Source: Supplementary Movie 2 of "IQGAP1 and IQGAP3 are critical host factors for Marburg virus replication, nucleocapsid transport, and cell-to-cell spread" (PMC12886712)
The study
The authors ask what the three human IQGAP scaffold proteins, which regulate the actin cytoskeleton among other things, do during Marburg virus infection. They use human hepatoma Huh-7 cells, with GFP-tagged IQGAPs and with IQGAP genes knocked out.

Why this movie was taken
It is one of three live-cell movies (Movies 1 to 3) following up fixed-cell images of where each tagged IQGAP lies. Huh-7 cells were infected with a recombinant Marburg virus that also makes VP30-RFP (red, labels viral nucleocapsids, about 1 µm long, and inclusion bodies) and transfected with a GFP-IQGAP plasmid (green). The caption does not name the isoform; from the order of the movies it is most likely GFP-IQGAP2. Single panel, strongly magnified. The thin line and circle appear to be tracking overlays for one red particle; the yellow ball is not explained and is probably a software marker. The printed clock runs from 0 to 15.197 s over 38 frames, about 0.4 s apart. Scale bar 0.5 µm.

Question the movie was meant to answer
Where is the green IQGAP signal relative to the red nucleocapsids over time in a living infected cell?

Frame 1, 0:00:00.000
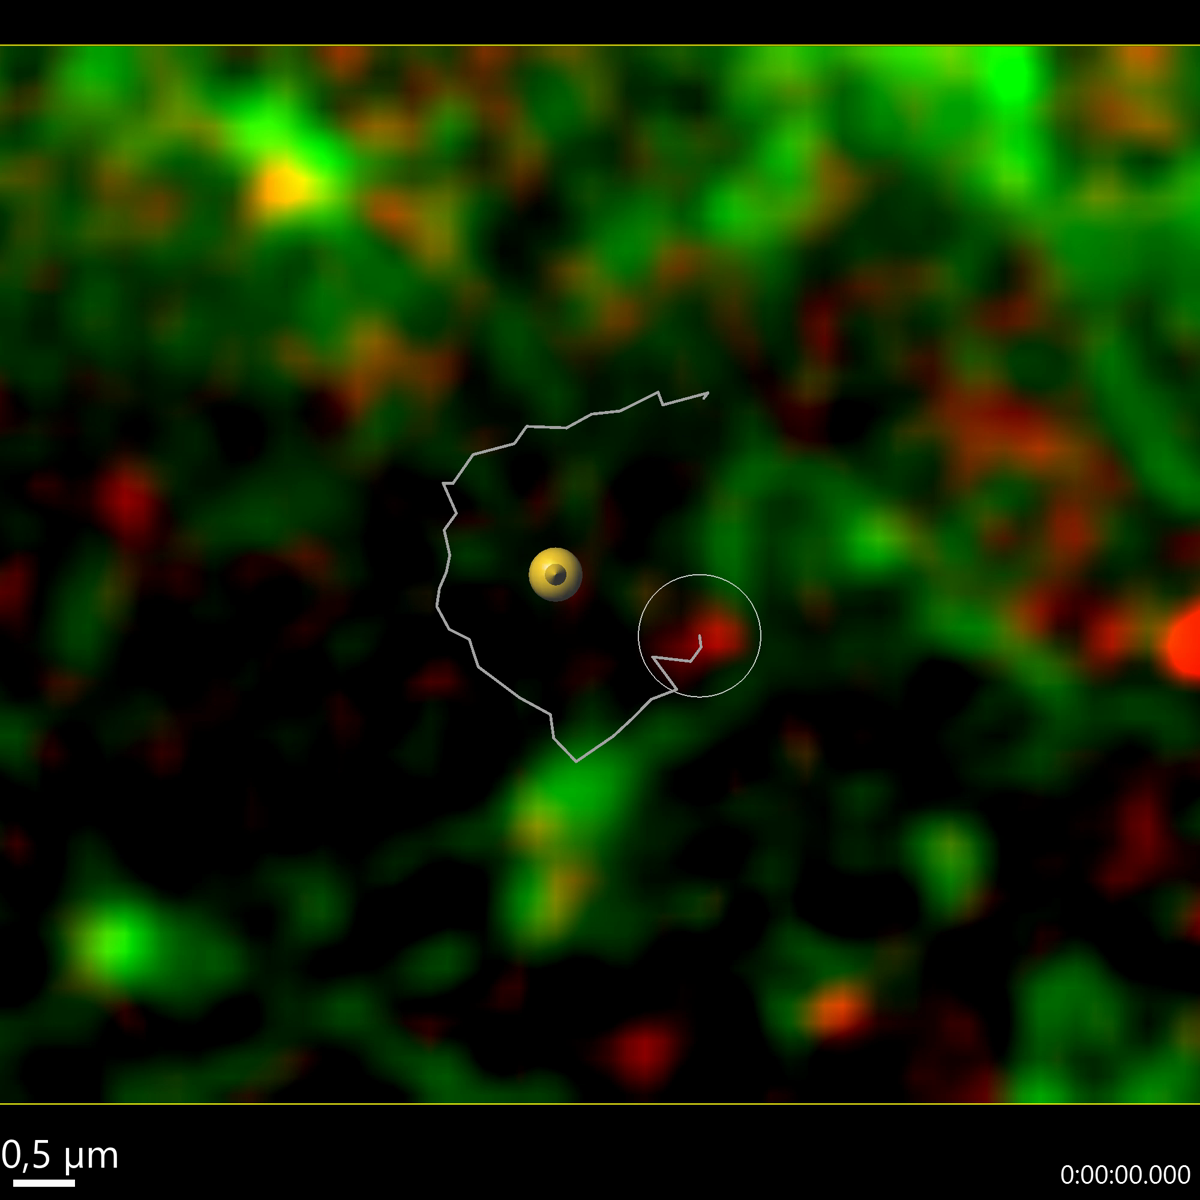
This Huh-7 hepatoma cell is making Marburg virus nucleocapsids, the helical packages of viral RNA and protein that VP30-RFP labels. In earlier work on Marburg virus, nucleocapsids assembled in inclusion bodies and then travelled to the plasma membrane for budding, driven by actin polymerisation (PMC6923871); a role for the Arp2/3 nucleator has been shown for the related Ebola virus (PMC7407605). IQGAPs bind actin filaments and link them to Rac1/Cdc42 signalling and to actin nucleation, so they could plausibly help shape or steer this transport; IQGAP1 has previously been reported as a comet-like tail at the rear of moving Marburg nucleocapsids (PMC4199773). The movie asks whether the tagged isoform, probably IQGAP2, accompanies a travelling nucleocapsid or only meets it in passing.

At time zero GFP-IQGAP is unevenly distributed, forming dense patches and fainter strands around IQGAP-poor cytoplasm. The tracked nucleocapsid, a short VP30-RFP body, sits at the edge of such a poor zone, with an IQGAP-containing arch beside it but little IQGAP signal on the particle itself. Elsewhere, several VP30 spots overlap or abut IQGAP patches; in one still, crowding and limited resolution could produce this without binding. Motion is not yet visible, but the overlaid track, if it is the full path, predicts roughly 7 µm of curved travel in 15 s, near 0.5 µm/s, compatible with actin-driven transport.

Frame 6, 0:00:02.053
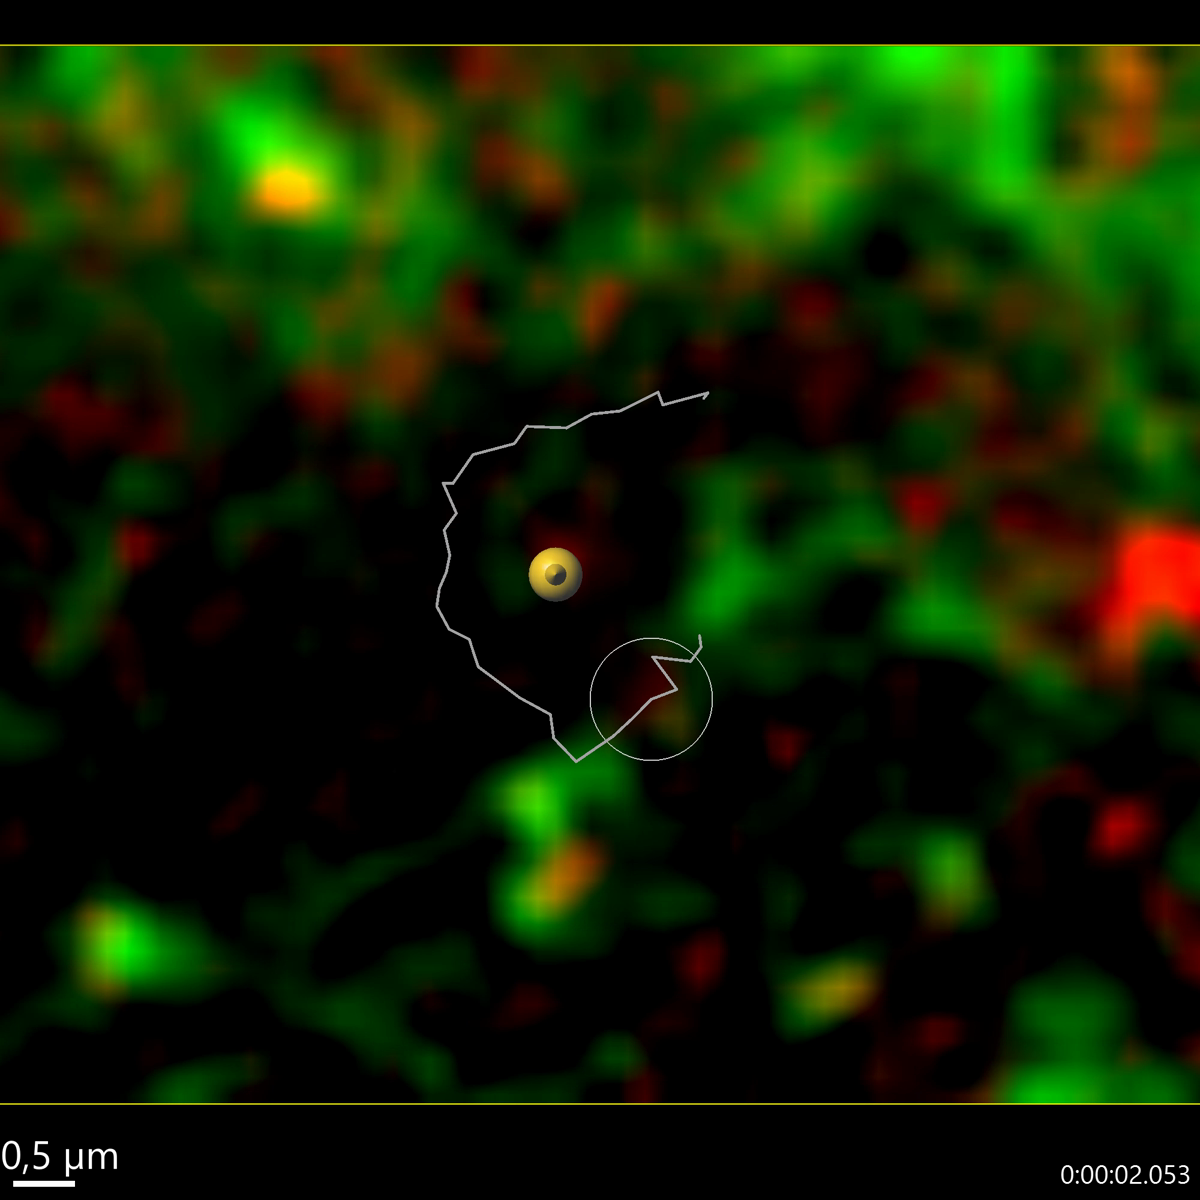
The tracked nucleocapsid has begun to move through IQGAP-poor cytoplasm, ending about 0.65 µm from its start after 2 s (net 0.3 µm/s). It creeps at first, then the track jumps, partly reverses and turns toward the IQGAP patch ahead. Actin-driven transport remains plausible, but the zigzag occurs where VP30-RFP is faint, so part of it is probably localisation error. The particle dims while VP30 on the nearby patch stays bright, suggesting that it tilts or drifts out of focus rather than bleaching.

The neighbouring IQGAP arch, at times a closed ring, is already remodelling. Its near limb brightens at the end facing the nucleocapsid, and that end advances about 0.4 µm in the particle's direction, finishing roughly 0.6 µm behind it. IQGAP may be joining actin assembled at the nucleocapsid's rear, but over so short a distance a cable shifting beside it would look the same. A weak IQGAP signal also lies at the particle's flank. By contrast, slow VP30 spots stay against IQGAP patches throughout, making chance passing less likely there, though not proving binding.

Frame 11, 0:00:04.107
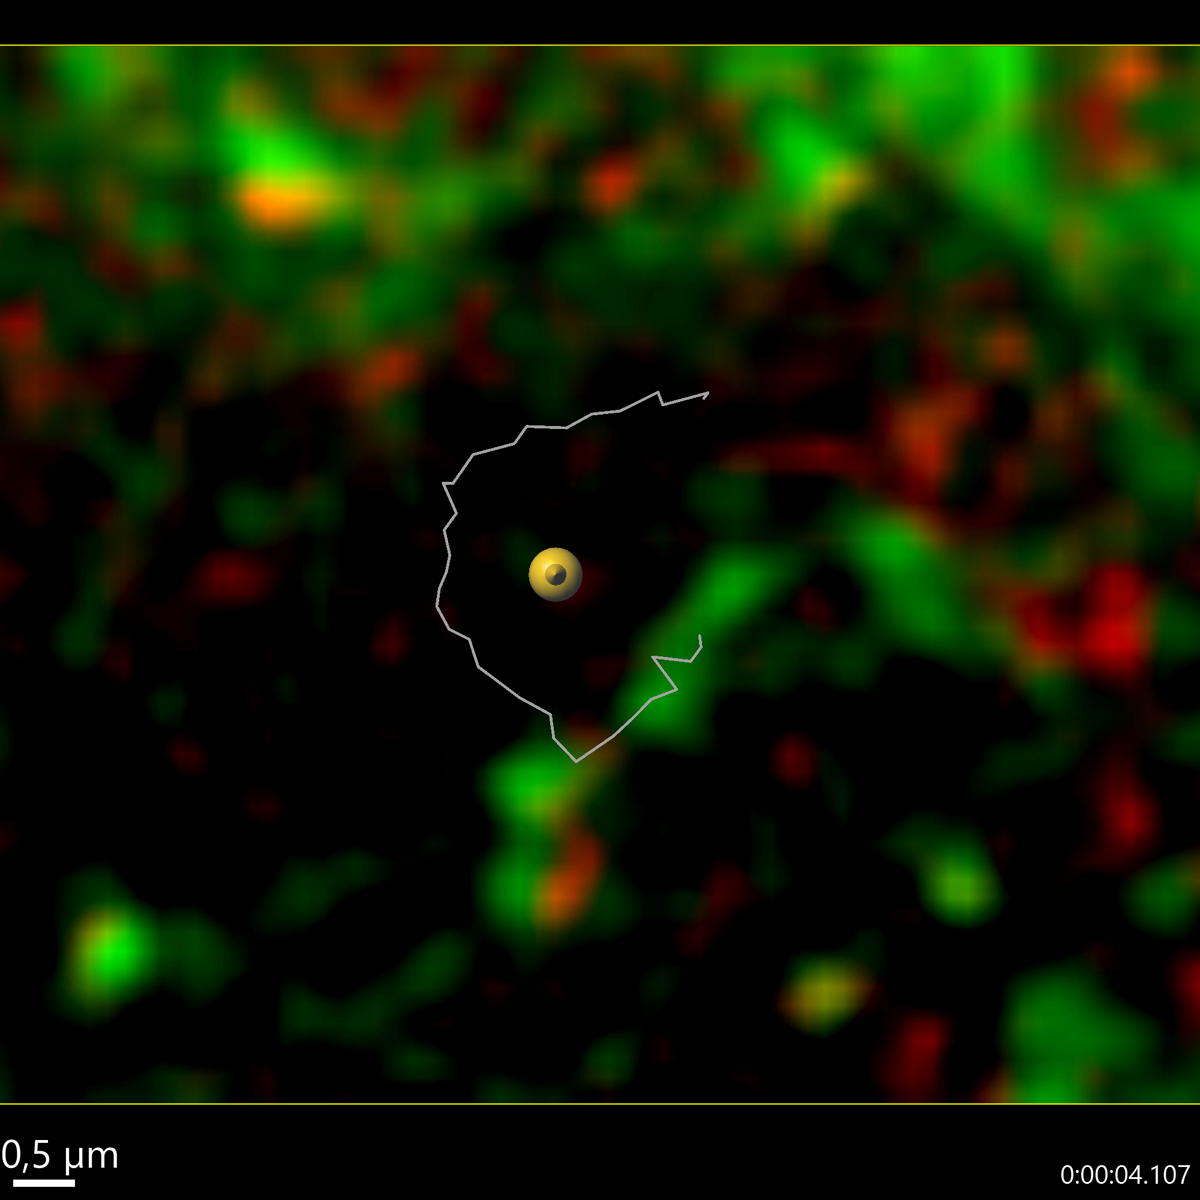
The tracked nucleocapsid now moves steadily, covering about 0.4 µm in 0.8 s (about 0.5 µm/s) without zigzagging, which fits actin-driven propulsion. It then nears the IQGAP patch ahead and the tracker drops it after 2.9 s. A faint VP30-RFP streak persists at the patch's edge, probably the same particle slowed or tilted, though its identity is uncertain.

Behind it, the near limb of the IQGAP arch lengthens by nearly 1 µm along the path just travelled, at a similar speed, so its tip keeps trailing the particle by roughly half a micrometre. IQGAP might be joining actin assembled in the nucleocapsid's wake, but a neighbouring filament swinging or rising into focus would look similar, and the strand is continuous with the arch rather than a detached comet tail.

The paired VP30–IQGAP spots nearby stay together, strengthening the case for lasting association. By 4 s another elongated VP30 body lies just beyond the end of the arch's other limb. The large VP30 body farther out dims and breaks into patches, more likely by leaving focus than by disassembling.

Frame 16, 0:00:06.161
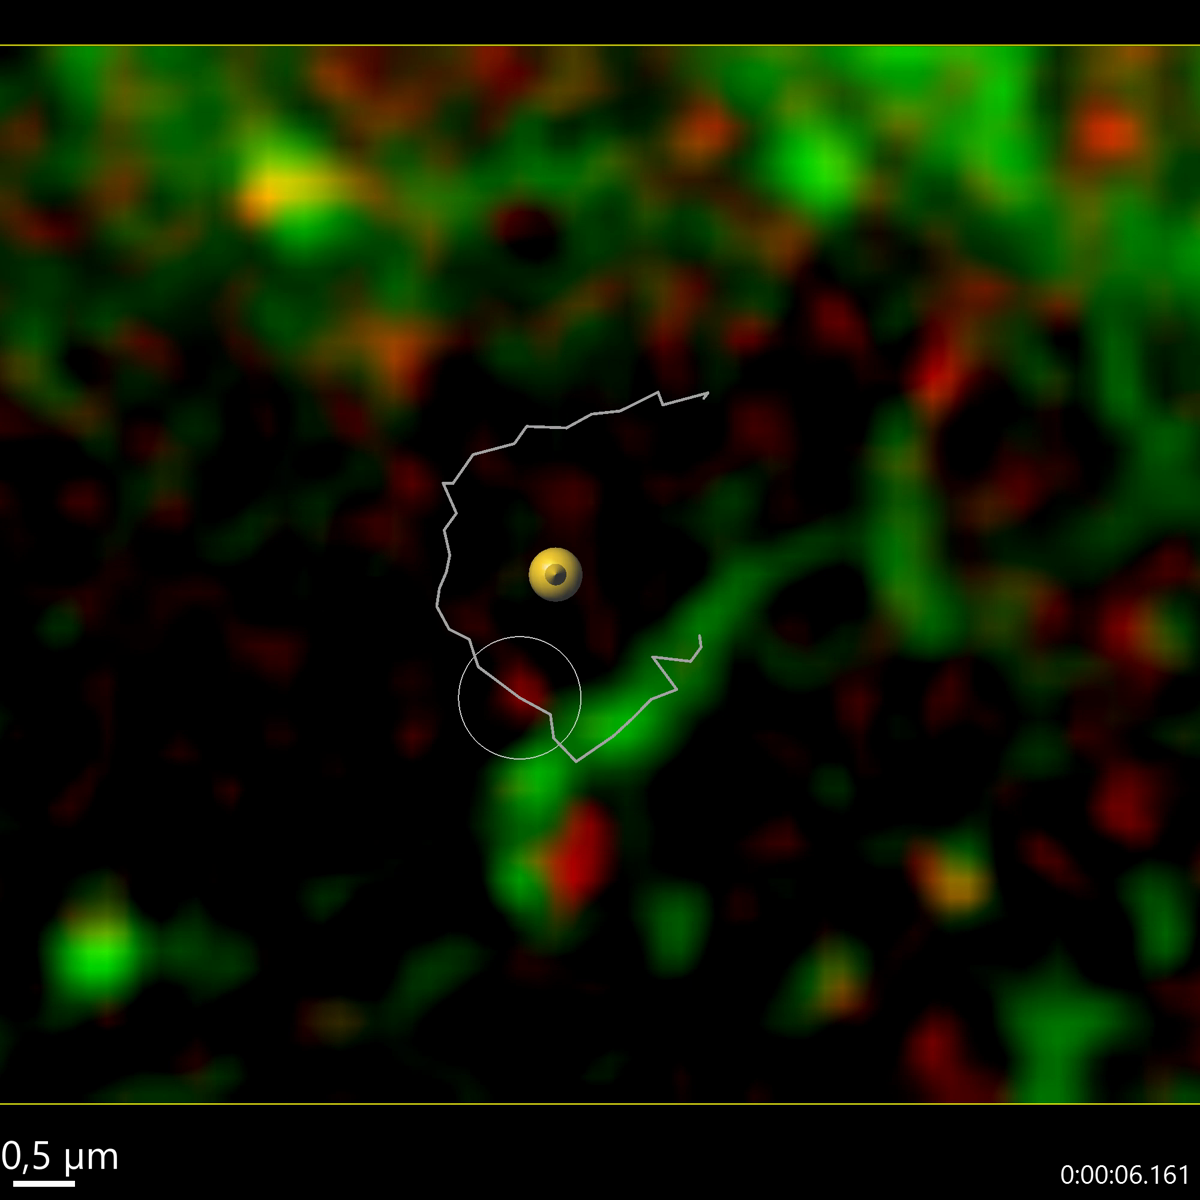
The tracked nucleocapsid turns almost at right angles beside the dense IQGAP patch, then leaves it. The tracker finds it again at the patch edge at 4.5 s, supporting the idea that the faint streak was the same particle. It covers about 0.25 µm in the next 0.8 s, then speeds up to roughly 0.5–0.7 µm/s, though single steps are near localisation error. Contact with denser actin may have slowed and deflected it; a reoriented propelling filament would look similar.

IQGAP now fills the gap behind it, joining the arch limb to the patch in one strand along the recent path. The nucleocapsid lies just ahead of its edge. This strengthens the wake interpretation, with IQGAP perhaps binding newly assembled actin, but a pre-existing cable shifting into place remains possible.

A second nucleocapsid appears to be doing the same. An elongated VP30 body moves away from the arch's other limb by about half a micrometre, and that limb lengthens after it by roughly 0.7 µm, so IQGAP again lies behind and VP30 in front. Nearby VP30 signal makes this particle's identity less secure. The VP30 body beside the patch stays attached.

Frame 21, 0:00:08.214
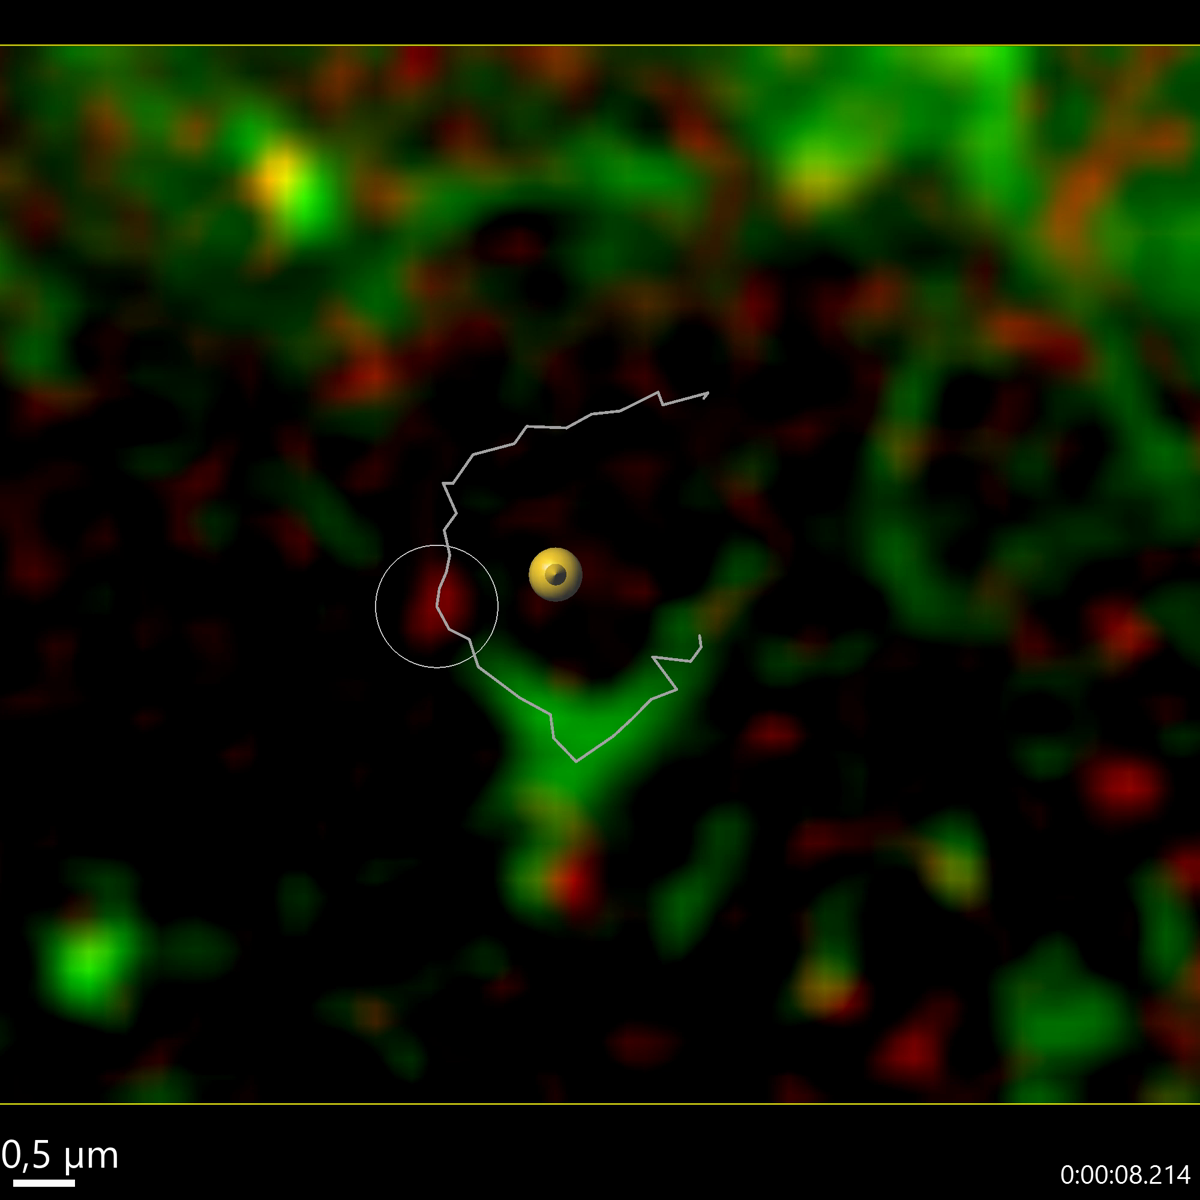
The nucleocapsid is now leaving an IQGAP-containing tail, probably the actin behind it that pushes it. It travels about 1 µm in 2 s, at a fairly steady 0.5 µm/s, bending gradually from its earlier heading. A new IQGAP arm grows out of the junction beside the patch and follows this fresh path, its tip roughly half a micrometre behind the particle's centre. There is still no clear IQGAP signal on the front or body of the nucleocapsid.

Because the arm reproduces the turn, a pre-existing cable swinging into place is now less likely. The oldest part of the strand fades and separates from the arch, so IQGAP is gained near the particle and lost farther back, as expected if it binds actin that assembles and then disassembles. Actin is not labelled, and focus drift could contribute to the fading.

The second nucleocapsid travels a further 0.9 µm by 7.8 s, near 0.6 µm/s, then is lost among crowded VP30 bodies. Its IQGAP strand extends after it until about 7 s and then dims, so a trailing IQGAP strand is probably not peculiar to the tracked particle. The VP30 body beside the shrinking patch still does not travel, so association with IQGAP alone does not produce transport.

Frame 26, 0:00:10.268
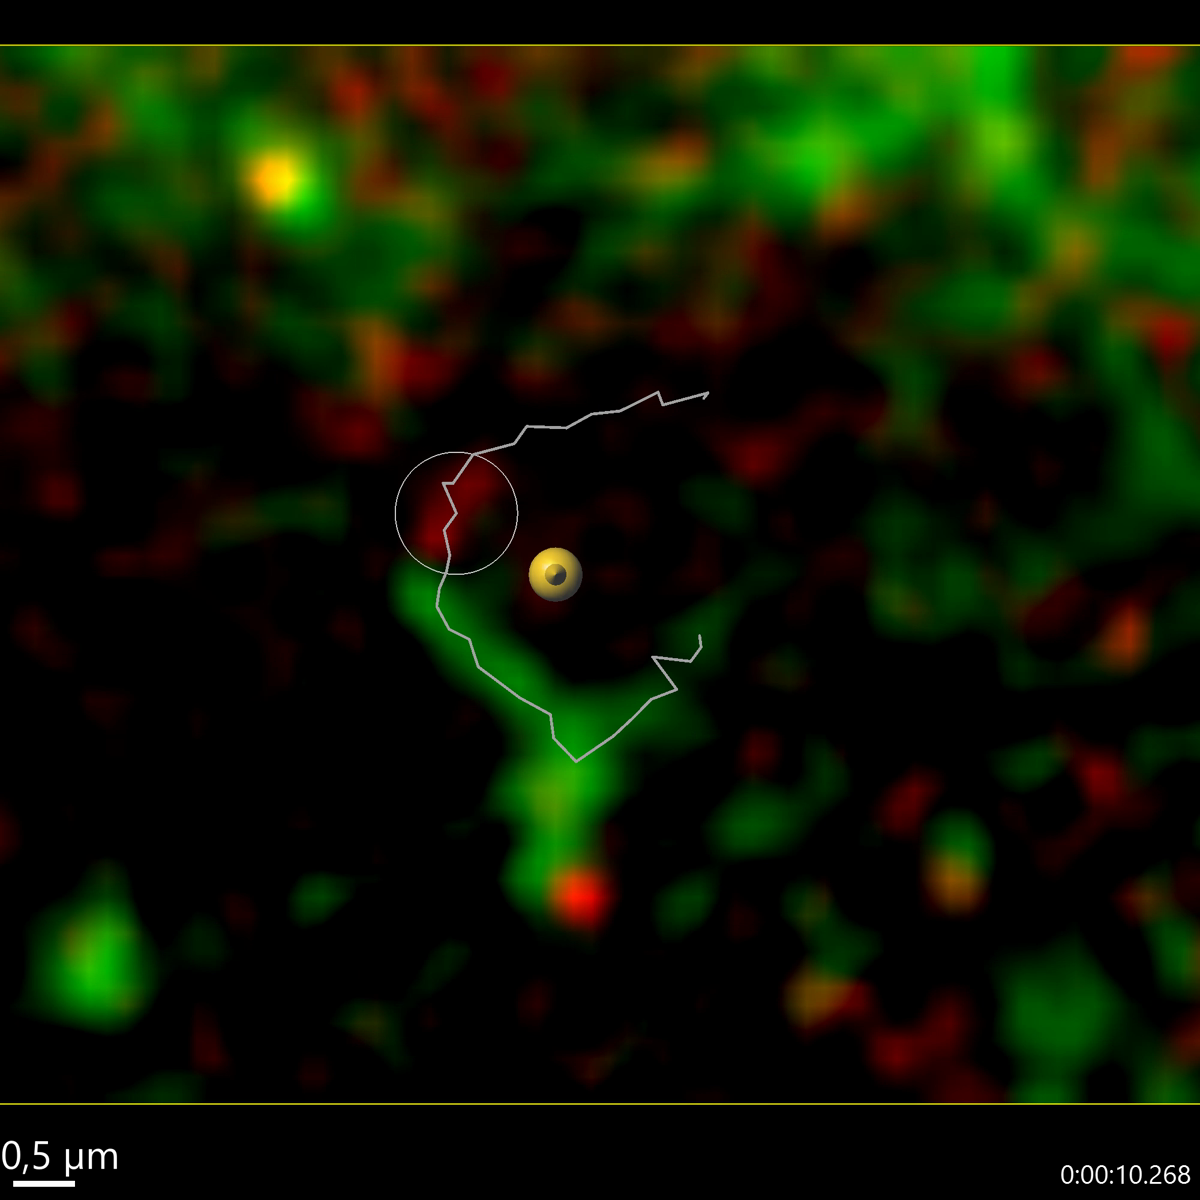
The IQGAP-containing tail keeps pace with the nucleocapsid, as expected if IQGAP joins actin assembling at its rear. The nucleocapsid advances about 0.8 µm at roughly 0.4 µm/s, slightly slower than before, and the tail tip advances by a similar distance. The gap of about half a micrometre between tip and particle centre is therefore kept. It is about half the particle's length: the VP30-RFP rod, now nearly 1 µm long, lies along its path with its rear end touching the tail, while its body and front remain IQGAP-poor.

By the end the tip is broader and brighter, and sits on the outer side of the curve as the rod tilts inward. Off-centre pushing could steer it, though this offset is close to the resolution limit. The oldest arm fades further while the newer one persists, supporting turnover along the tail.

The VP30 body on the dense patch becomes compact, probably by tilting, at the end of the narrowed patch. It shifts only about 0.2 µm, so it remains tethered or stalled. The second moving nucleocapsid can no longer be followed.

